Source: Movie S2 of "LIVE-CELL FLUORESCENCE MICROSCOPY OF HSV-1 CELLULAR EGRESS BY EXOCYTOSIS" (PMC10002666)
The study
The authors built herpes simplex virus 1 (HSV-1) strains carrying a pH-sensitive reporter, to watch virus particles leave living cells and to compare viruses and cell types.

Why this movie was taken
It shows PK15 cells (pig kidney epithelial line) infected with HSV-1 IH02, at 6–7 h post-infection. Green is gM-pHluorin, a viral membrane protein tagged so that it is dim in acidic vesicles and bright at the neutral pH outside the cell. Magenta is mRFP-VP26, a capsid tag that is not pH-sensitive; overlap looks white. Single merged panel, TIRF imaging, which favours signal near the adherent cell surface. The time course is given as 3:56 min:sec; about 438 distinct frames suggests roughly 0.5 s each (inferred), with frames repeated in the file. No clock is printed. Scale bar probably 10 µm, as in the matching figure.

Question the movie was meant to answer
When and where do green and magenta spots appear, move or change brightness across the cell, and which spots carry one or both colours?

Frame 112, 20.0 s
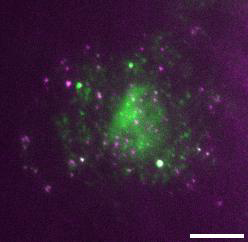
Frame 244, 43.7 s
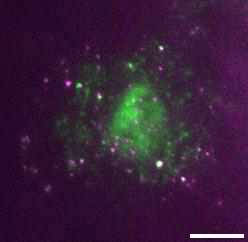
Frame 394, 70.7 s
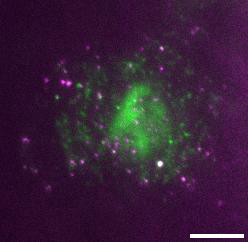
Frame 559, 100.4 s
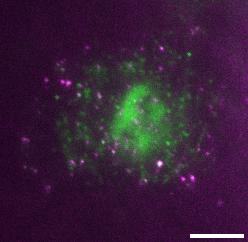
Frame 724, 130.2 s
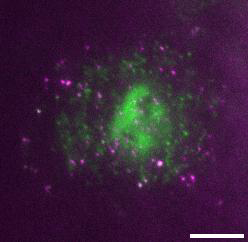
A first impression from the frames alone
Capsid tag jumps in the same half second as gM, although it does not report pH. Seen: at most sites mRFP-VP26 rises together with gM in one step, often two- to fourfold, sometimes with a shift of a few tenths of a micrometre, and then stays. Known: neutralizing a vesicle lumen should brighten gM-pHluorin but not mRFP-VP26, and TIRF brightness falls steeply with distance from the glass. Inference: fusion may be coupled to a fast axial movement, for example collapse of the vesicle dropping the virion onto the glass. Alternatives are arrival of a second virion, rapid docking and fusion inside one frame interval, marker leakage in the compressed merge, or slight pH sensitivity of mRFP inside the virion.

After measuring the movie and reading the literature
Capsid brightens in step with virus release
In one pig kidney cell, 17 of 20 herpesvirus release events that already had a capsid spot at the site showed that spot brighten by more than half at release, although the capsid tag should not respond to acidity; why it brightens, perhaps because the particle drops toward the glass, was not tested.

What could not be tested comes first: no tool here gives particle height, so the proposed cause, a drop toward the glass, is inference. The data are one PK15 cell and one Vero cell, in compressed merged colour.

Herpesvirus particles leave inside small acidic vesicles that fuse with the plasma membrane. The gM-pHluorin tag lights up when the vesicle opens; the mRFP capsid tag should not react. The first reader saw it jump anyway, and in this cell it does.

I took every clear gM step (39) and read the capsid channel on the file's own half-resolution colour grid. In 20 events a capsid spot was already at the site. It was flat for five seconds, then rose from about 33 to 77 and stayed: 17 of 20 above 1.5-fold, median 1.96. In 15 of 17 events with a measurable rise both channels stepped in the same half-second frame. The same sites earlier changed by 0.98-fold, with 2.6% of windows above 1.5-fold. Box flux rose 1.89-fold, though four of 20 rose little. The four named events are real, and image strips show the step.

Leakage is unlikely: gM steps of 90-100 occur with no capsid change, though only two such events exceed 60 levels in this movie. A pH response of mRFP looks too small.

Two accounts remain. Fusion may drop the waiting virion toward the glass, where the field is stronger; or a second capsid arrives and fuses within a frame. A capsid is already present at 65% of two-colour sites against 17% of displaced points, which favours the first. Against it: the amount added is the same with or without a prior spot (p = 0.37), in Vero it is larger without one (p = 0.03), seven of 20 spots shift by more than a pixel, and capsid steps also happen without gM. I put the drop at about 55%, arrival at about 30%, and do not call it settled.

In Vero only 13 of 39 docked events exceed 1.5-fold, against 8% of null windows. The REF and Panc-1 kymographs show no obvious step, so I claim nothing for other cells.

The source paper's Fig. 4 kymographs contain the transition, but its text and plots do not report a capsid step. The nearest work, PRV in PK15 cells, reports a 116 nm jerk after dequenching and plots a capsid average I could not view. What may be new is only the counted brightness step in HSV-1. Raw two-channel data at two penetration depths would decide the cause.

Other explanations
1. A new capsid arrives and fuses within one frame, sometimes over a bystander: about 30% as the main cause, and probably true of a subset. For: 11/31 two-colour events lack a prior spot; capsid leads by one frame in 2/17 docked and 3/9 other events; similar dM in both classes; shifts >1 px in 7/20 and apparent dwell up to 147 s; at 199.3 s capsid rises first. Against: a prior capsid is at 65% of two-colour sites against 17% of displaced points, so chance bystanders explain only a minority.
2. Colour leakage or pHluorin spill into red: <4%. The green-only class is selected for low M, so its median is circular; what counts is that gM steps as large as 90-100 exist with dM/dG 0.03 and -0.01 (only 2 events >60; Vero 0.10, 0.17, -0.14). Uniform leakage would appear there. The effect also survives chroma-grid binning and box sums.
3. mRFP pH response: <6%. Fig. 2B (one representative particle) and the 2014 paper (154 or more particles per condition) find mRFP little affected at pH 6 against 7. pKa near 4.5 allows at most about 1.2x at pH 5.2 (established knowledge plus inference). The pH below 6 was not tested there.
4. Focus or stage shift: <2%. Drift under 0.5 px; steps are local and at different times.
5. Local membrane or lateral movement with fusion: about 5%, not separable here.

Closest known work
Nearest, PMC4256261 (opened, text only; figures not viewable): PRV, same two tags, PK15, TIRF. Same: pause of about 9 s, jerk within 200 ms of exocytosis, 116 nm displacement, 'post-fusion membrane relaxation'; Fig. 2F plots an mRFP capsid average over 32 events, which may already show the step. What is left as new: HSV-1 rather than PRV, and the capsid brightness step stated and counted; the passages read do not discuss brightness or axial movement.
PMC4959669 (opened): exocytosis classes and Rabs; no capsid step in the passages read.
PMC10883806 (opened): published version, same kymograph wording.
PMC11406995, PMC11023632 (opened): no capsid step in the passages read.
PMC7930027, PMC1876815, PMC5525284: titles and openings only.

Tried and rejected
Full-resolution peak values were set aside once half-resolution chroma was found. Capsid up-steps without gM: 44 of 116 (16 at occupied sites, 28 at empty ones), so I relied on gM-triggered statistics, which do not select on M size. Separating drop from addition by dM failed (p = 0.37) and in Vero leaned against the drop. Searches for pH-insensitive cargo brightening at fusion gave no direct report in titles or openings.

